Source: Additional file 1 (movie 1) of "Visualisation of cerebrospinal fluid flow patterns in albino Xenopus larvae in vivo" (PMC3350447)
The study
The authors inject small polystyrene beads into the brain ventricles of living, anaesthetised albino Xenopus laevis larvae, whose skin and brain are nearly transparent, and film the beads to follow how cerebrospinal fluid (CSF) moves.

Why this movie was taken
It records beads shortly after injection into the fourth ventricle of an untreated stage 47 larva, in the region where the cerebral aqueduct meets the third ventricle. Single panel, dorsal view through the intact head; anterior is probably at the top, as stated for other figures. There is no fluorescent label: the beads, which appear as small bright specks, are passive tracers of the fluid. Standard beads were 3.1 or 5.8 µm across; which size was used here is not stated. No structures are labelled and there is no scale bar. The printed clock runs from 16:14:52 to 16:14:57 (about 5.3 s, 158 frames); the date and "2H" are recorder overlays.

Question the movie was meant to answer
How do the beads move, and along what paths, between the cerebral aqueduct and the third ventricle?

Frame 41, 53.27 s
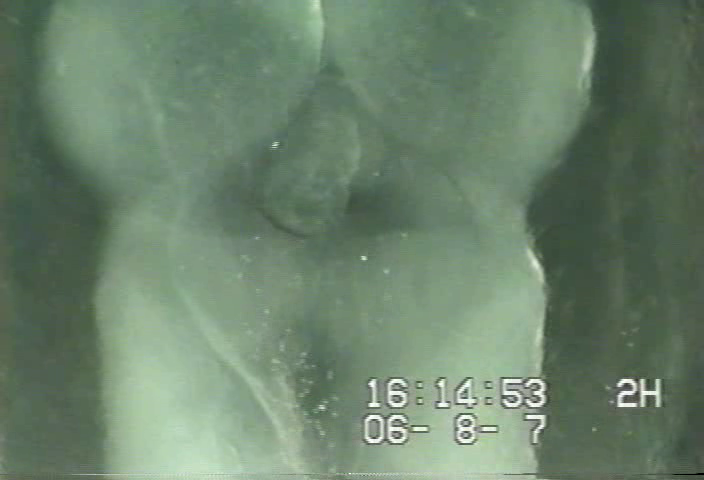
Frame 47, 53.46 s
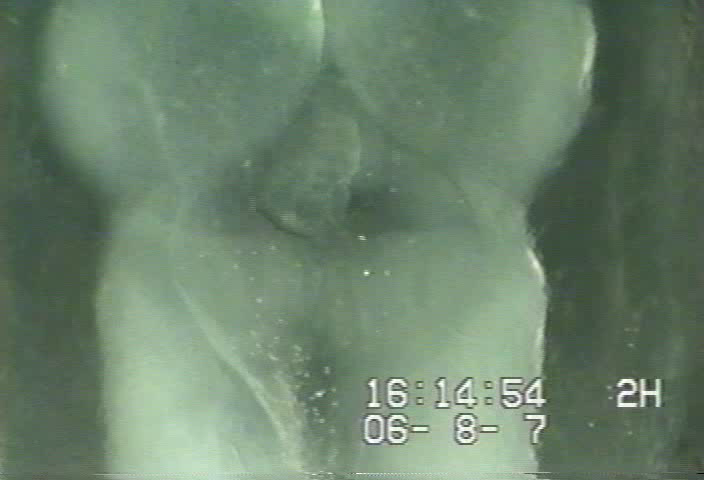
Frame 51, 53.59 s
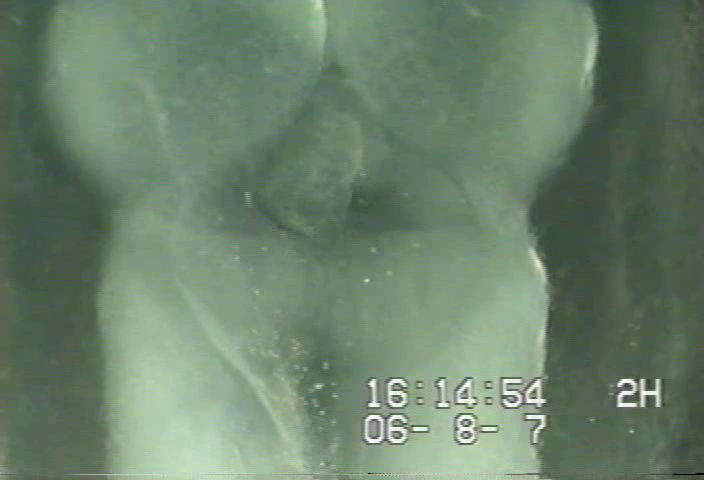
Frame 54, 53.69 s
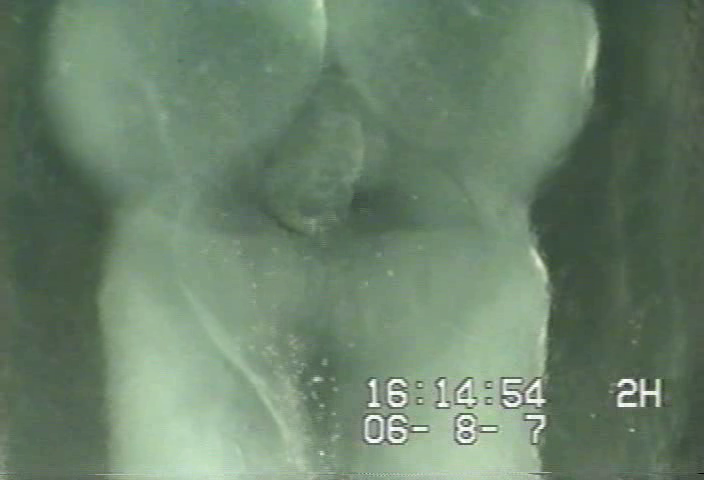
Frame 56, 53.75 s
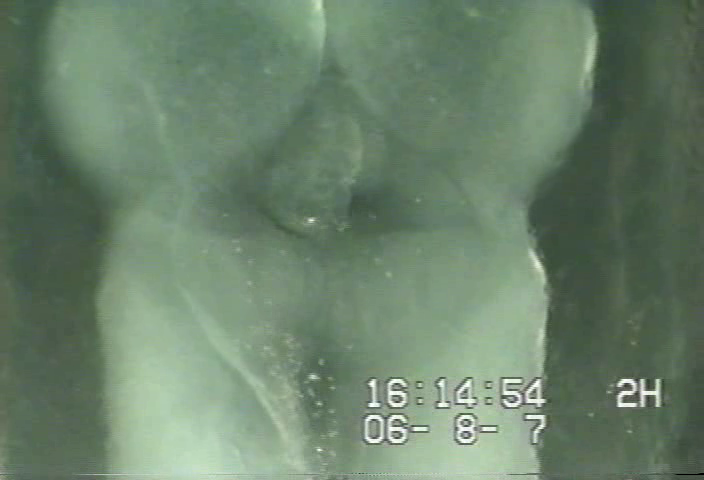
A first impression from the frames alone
Counter-rotating cells may share one jet behind the oval body. Frames: on the inflow side, beads run backward along the oval body's flank and turn into the crossing (frames 41-56, 125-135). On the far side, some beads curl forward beside the body (frames 71-77, 104-122). This is part of a circulation around the body, opposite in sense to the gyre behind it, and both share the fast crossing. The notes treat these as side eddies. Inference: a band of directed cilia on or facing the caudal surface could drive one wall jet that sets both circulations turning. The front limb of the second cell was not seen.

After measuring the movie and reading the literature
A small opposite eddy beside the choroid plexus
In one tadpole's brain fluid, a fast stream behind the choroid plexus splits, most beads joining a large clockwise swirl and some (6 of 23) curling the other way into a pocket on the right, but no bead was seen to circle the plexus.

Two things could not be shown. No bead circled the choroid plexus, and neither bead depth nor cilia can be read from this movie. The complete pattern appeared in 0 of 3 other movies.

What is seen is narrower. In this one larva, fluid crosses from left to right behind a rounded body that Figure 3a labels choroid plexus: 33 of 35 tracks go right, none left. At the far end the stream divides. Of 23 tracks leaving it, 17 turn backward into the large clockwise gyre and 6 turn forward into a pocket on the right. In that pocket 10 of 18 tracks turn counter-clockwise by more than 30 degrees and none clockwise. Rotation is +2.01 per second in the pocket and -2.56 in the gyre, both intervals excluding zero. The pocket value stays positive without the crossing and without tracks containing large steps. Shuffling the frames leaves 0-2 pocket tracks instead of 16. So the opposite-sign region is real, although no pocket bead completes a loop.

The proposed circulation around the plexus is not supported. Its sense is right on the near left flank, the near rear and most of the near rear-right. Close beside the right flank, however, 3 of 3 tracks oppose it; a wider box is mixed, 4 backward and 2 forward. No front limb was found. One left bead turns away from the plexus. I also looked for a mirror-image loop on the left and withdraw it: of seven tracks, one turns clockwise and two counter-clockwise.

Elsewhere, movie 4 repeats the crossing and clockwise gyre. Movie 5 has a counter-clockwise right cell and a clockwise left one, where the paper describes semicircular flow. Movie 2 goes against a general rule: right of the plexus every measured window flows backward.

The cause is untested. Cilia on the plexus, cilia on the pocket wall, or passive driving by the stream would give the same sign. The paper suggests active plexus cilia because flow nearby is fast; here the left flank is as fast as the crossing.

The source plots these trajectories and describes the clockwise gyre. Adjacent opposite flow fields that reinforce where they meet are published for Xenopus in side view. What remains is a modest detail: one stream feeding two opposite swirls at the plexus tip, in one animal. Depth-resolved tracking in several larvae would test it.

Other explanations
1. One counter-clockwise circulation around the body (first reader), about 0.15. FOR: the sense is right on the near left flank (4 of 4), the near rear (16 of 16) and the near rear-right (12 of 16); left tracks 91 and 92 bend counter-clockwise by 77 and 110 degrees. AGAINST: near right flank 3 of 3 opposite, no front limb, track 170 turning away; not seen in S2 or S5.

2. Forward-curling beads at another depth, overlapping the crossing only in projection, about 0.2. FOR: beads brighten, blur and vanish there; the paper reports opposite dorsal and ventral flow in the aqueduct. AGAINST: tracks 20 and 70 leave the crossing rightward and then turn forward without a break. One view cannot settle it.

3. Artefact of linking or interlacing, below 0.05. Shuffled controls and the step-size filter argue against it.

Causes, all untested: cilia on the caudal plexus face, cilia on the pocket wall, or a passive cavity eddy driven by the stream. All would give the same sign of rotation.

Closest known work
Nearest: PMC3350447 (source, opened). Same: clockwise gyre, fast flow by the plexus, plexus cilia suggested as driver, lateral-ventricle semicircles, and this movie's tracks plotted in Figure 3a. Left as new: the division of the crossing between the gyre and an opposite right pocket eddy.

PMC6470164 (opened at passages). X. tropicalis, five flow fields; adjacent FF1 (clockwise) and FF2 (counter-clockwise) reinforce each other where they meet. Same principle; differs in being mid-sagittal and not located at the plexus tip.

PMC7731788 (opened at passages). The same five fields, cilia-driven and not cardiac. Mid-sagittal.

PMC3848805 (opened at passages). Multiciliated plexus cells, foxj1-dependent flow; no map of this junction in passages read.

PMC7017332 (opened at passages). Whirls and streams in mouse ventral third ventricle explants.

PMC4325912 (opened at passages). Review of plexus cilia; no such flow map in passages read.

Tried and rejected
Withdrawn: a mirror-image clockwise loop on the left in this movie. It rested on one bead; per-track turning gave 1 clockwise and 2 counter-clockwise of 7, and vorticity was inconclusive. Withdrawn: that the crossing is the fastest stream overall; the left flank matches it. Ensemble PIV of the main movie was nearly empty because beads are sparse. The sector analysis found no closed circuit around the body. S3 would not decode, so cilia were not tested. No scale conversion was attempted.

